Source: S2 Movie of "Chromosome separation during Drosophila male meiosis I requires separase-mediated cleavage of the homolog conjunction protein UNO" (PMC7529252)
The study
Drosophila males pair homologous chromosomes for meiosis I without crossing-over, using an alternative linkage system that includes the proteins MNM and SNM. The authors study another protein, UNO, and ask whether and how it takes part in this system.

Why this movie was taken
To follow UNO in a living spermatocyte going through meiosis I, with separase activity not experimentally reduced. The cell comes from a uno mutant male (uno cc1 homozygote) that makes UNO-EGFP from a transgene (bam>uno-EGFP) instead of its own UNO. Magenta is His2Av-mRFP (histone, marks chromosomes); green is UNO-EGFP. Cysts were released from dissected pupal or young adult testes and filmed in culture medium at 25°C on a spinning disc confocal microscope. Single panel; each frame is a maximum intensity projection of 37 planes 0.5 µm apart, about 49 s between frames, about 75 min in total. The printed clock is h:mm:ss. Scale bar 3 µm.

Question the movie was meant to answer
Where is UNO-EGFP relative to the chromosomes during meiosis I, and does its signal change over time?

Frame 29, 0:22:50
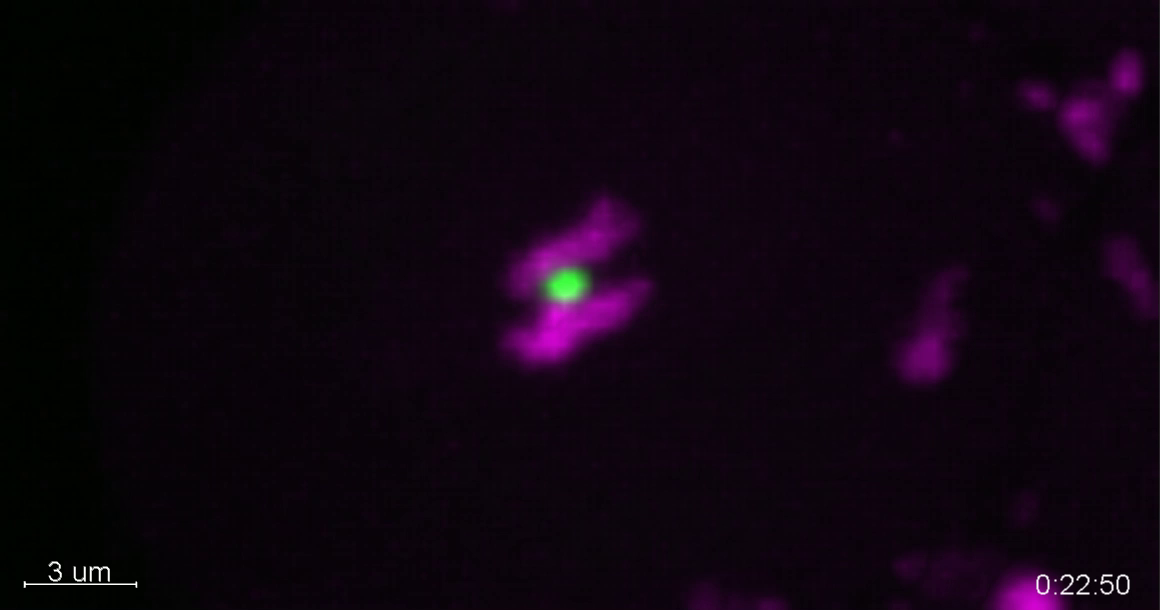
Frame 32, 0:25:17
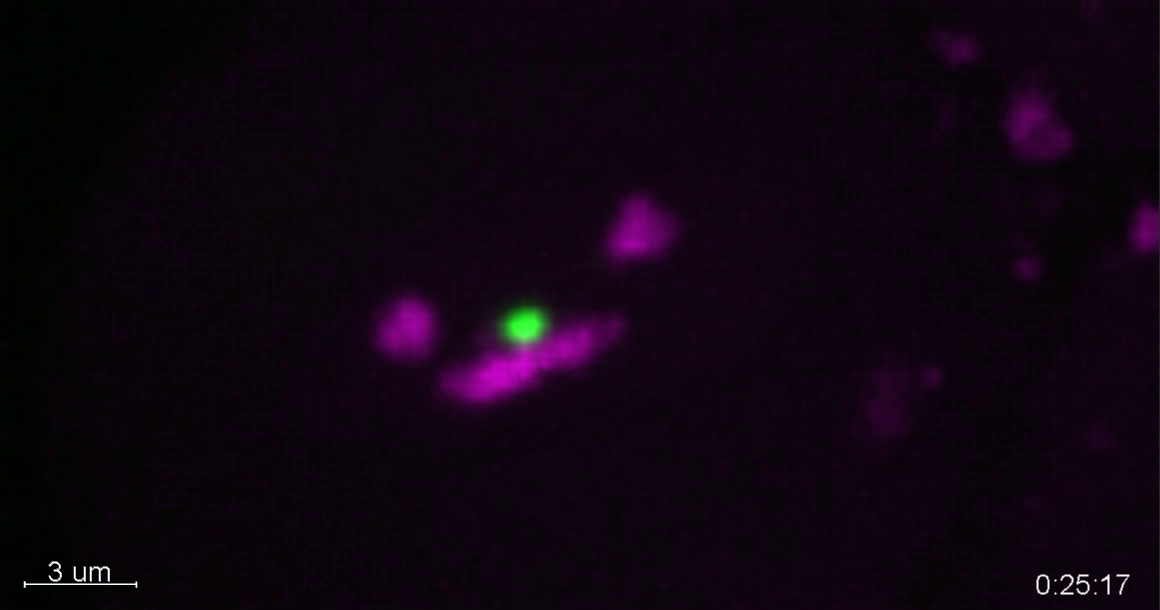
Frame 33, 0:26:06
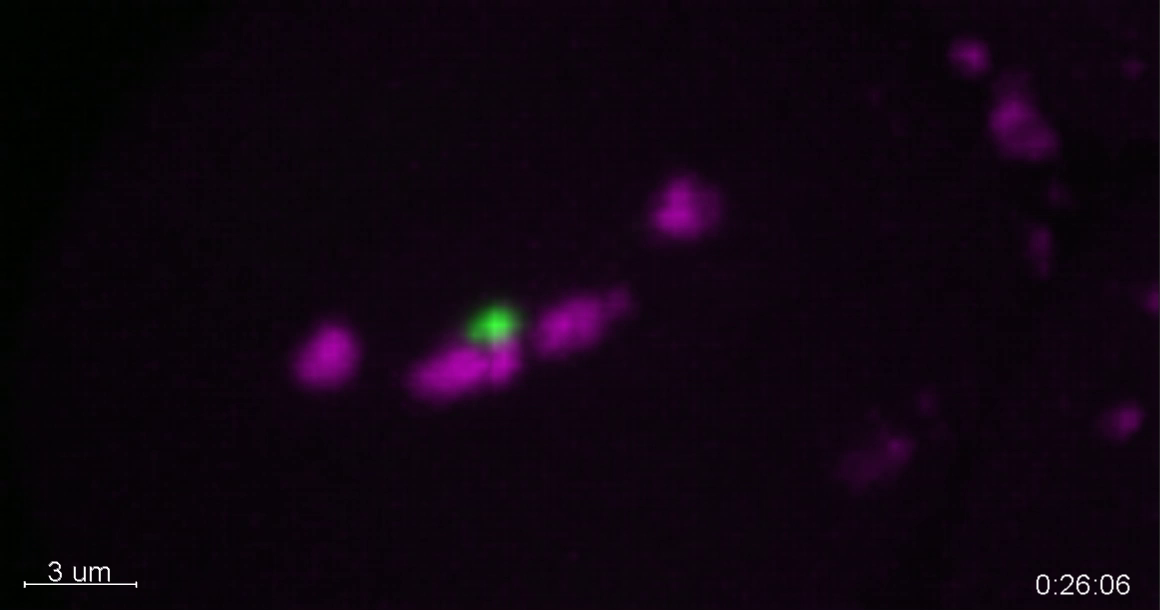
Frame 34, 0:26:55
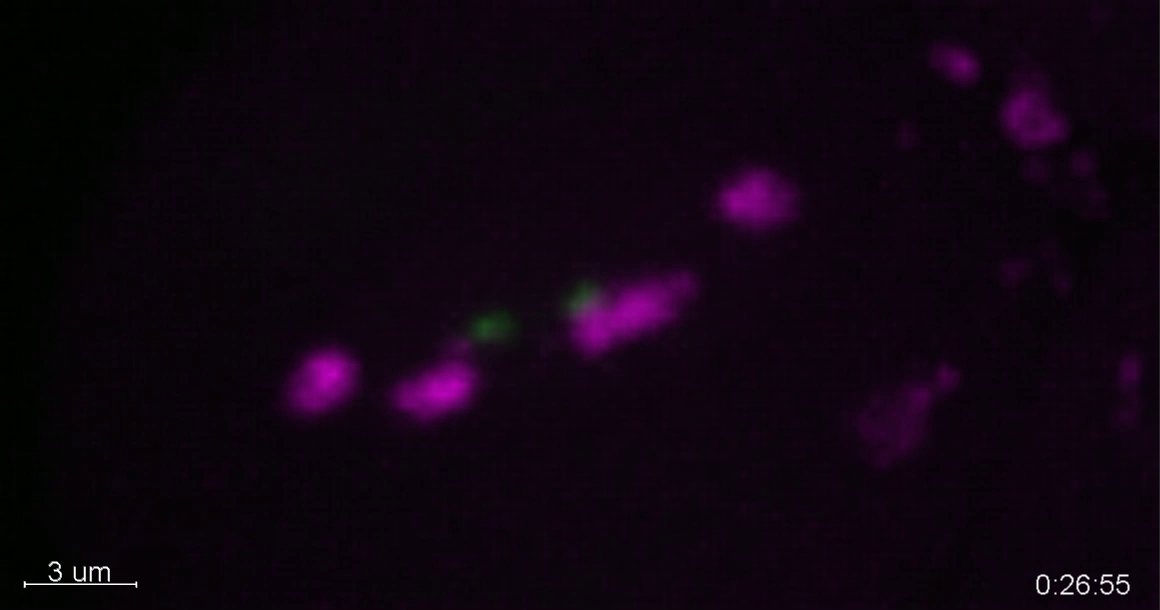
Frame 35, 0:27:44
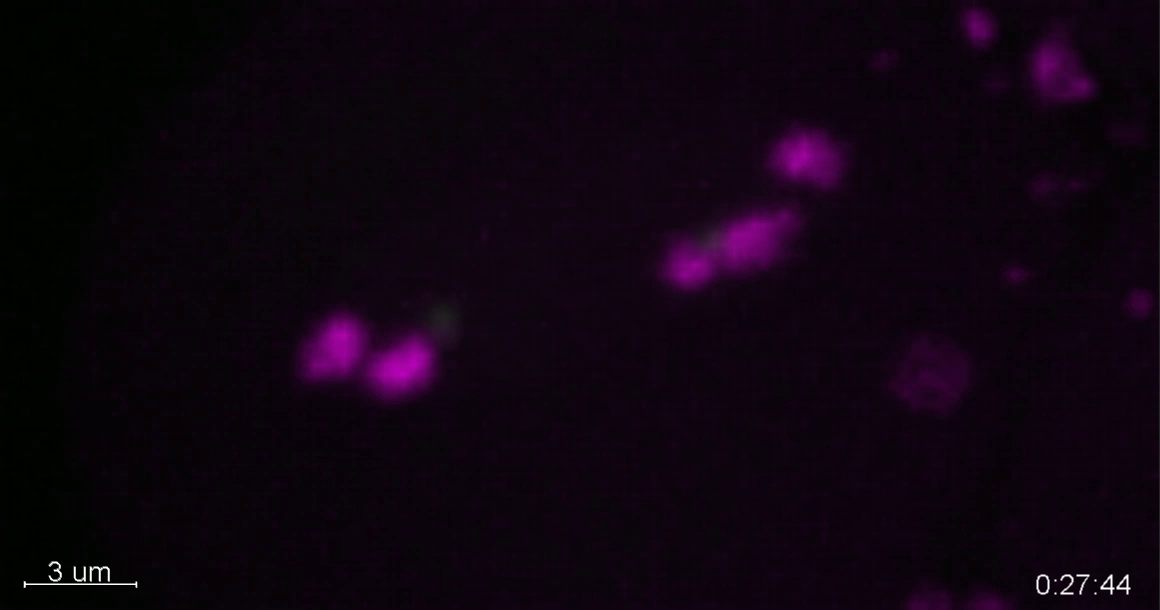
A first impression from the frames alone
Homologs part in a staggered order (one autosome, the other autosome, then presumed X-Y), and the first pair leaves before the UNO focus visibly dims. Seen: by 0:25:17 the upper pair is about 6.5 µm apart, while the lower bivalent is still joined and UNO is a single bright body. The lower pair breaks by 0:26:06, with the first UNO dimming. UNO splits only by 0:26:55. Known: linker proteins are far weaker on autosomes than at X-Y. Inference: bivalents may release in order of how much linker must be cleared, so a gradual rise in separase activity would be read out as a sequence. Alternatives are early failure of an incompletely rescued autosomal link, different spindle tension, or residual entanglement of the lower pair.

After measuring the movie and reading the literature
One chromosome pair parts before the others
In one fly sperm-precursor cell, one large chromosome pair came apart roughly 1.8 minutes before the other and before the bright sex-chromosome linker spot began to fade, but only 1 of 3 comparable cells showed this clearly, the paper already reports most of the sequence, and the cause was not tested.

The cause could not be tested: these movies offer no separase sensor, no measure of tension, and no usable autosomal UNO signal in this cell. What can be checked is the sequence, and in this one cell it is real.

The upper large pair opens first. Its chromatin valley falls from 87% of the weaker half at frame 29 to 7% at frame 31, and its halves are 6.2 µm apart at frame 32. The lower pair still has a 90% valley at frame 32, then 27% and 4% in the next two frames. The interpolated stagger is about 105 s. The UNO dot on the presumed X-Y pair holds through frame 32, drops 15% in frame 33 and is two faint remnants in frame 34. Its core is clipped, but its unclipped shoulders also hold until frame 33. The first pair therefore leads visible dimming by 49-147 s. That X-Y comes after the lower pair is resolved only weakly, because the clean lower gap and the dot split appear in the same frame.

It does not generalise. A clear lead of one autosome over the other and over dimming appeared in 0 of 3 other comparable cells. In S4 one pair is free first, but the dot has already fallen 18% in that frame. In S5 chromosome 3 stretches first, then the autosomes move off nearly together; my own valley profiles there were mixed and partly favoured chromosome 2. S3 keeps a bridge after UNO has gone and cannot be read. In S7B at least one cell's autosomes move after the dot begins to fall. Separase-depleted cell S6 shows that chromatin gaps alone need not mean release.

Most of the sequence is published. The source describes slow early movement, dot loss as autosomes separate, and the slight X-Y lag; Fig 5A shows what appears to be this cell, and S7D plots individual bivalents in one cell. Its non-cleavable UNO result, 20 cells in five movies, supports linker load as a reason for X-Y being last.

What is left is a measured gap between two large autosomes in one cell. I favour ordinary variation. Ordering by linker load and weak rescue of one link stay possible. The test is identified centromeres at 5-10 s in many wild-type cells, with linker signal measured on each pair.

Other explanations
A. Order of autosomes set by linker load under rising separase (first reader): about 12%. For: extends the X-Y logic. Against: 0 of 3 other cells show a clear lead; no autosomal UNO measured in this cell, no separase sensor.
B. Early failure of an incompletely rescued autosomal link: about 15%. For: transgene rescue of a uno mutant; PMC6538143 shows one autosome parting prematurely in an mnm late-expression cell. Against: the pair held through metaphase; the source says segregation is restored.
C. The gap is stretching rather than release: about 5%. For: separase-depleted S6 shows histone gaps and later bridging. Against: valley 4% and 3.1-3.7 µm per frame in frames 31-33.
D. Projection, clipping or frame artefact: about 3%. Against: stable unclipped shoulders, and every frame 29-36 differs. Tilt in depth could change the distances.

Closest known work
Nearest: PMC7529252 (source, opened in passages; S7 and Fig 5 viewed). Same: this cell, autosomes before XY, per-bivalent curves with chr 3 stretching first. Left as new: the measured gap of about 105 s between the two large autosomes in one cell.
PMC6538143 (opened in passages): XY separates with slight delay as MNM goes; one autosome parting early in an mnm late-expression cell. Differs: prometaphase, different gene.
PMC9767379 (opened in passages): one or two linker dots per autosome, UNO cleavage sufficient for release; no release order found.
PMC5957430 (opened in passages): centromere tracking in male meiosis; no autosome order found.
PMC7529219 (opened in passages): commentary; no order found.
Seen only as search openings, not opened: PMC4847790, PMC9612826, PMC9359577, PMC1820851 (asynchronous sister separation after Rad21 depletion in human mitosis).

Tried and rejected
S5 valley profiles gave mixed results: chr 3 was more open at frame 10 (0.19 against 0.42), but chr 2 was more open at frames 16 and 18 (0.04 and 0.03 against 0.16 and 0.17), against chr 3 parting first. Neighbouring bivalents cross the lines, so I relied on the published centromere curve, which shows stretching rather than release order. Ranking autosomes by histone intensity failed: X-Y merges with the upper pair and projections are not integrals. Testing order against load in S3 failed: the autosomal dot could not be assigned to a pair. My MNM dot estimate in S5 was contaminated by centromere dots. S1, S7, S8 and S9 were not opened.

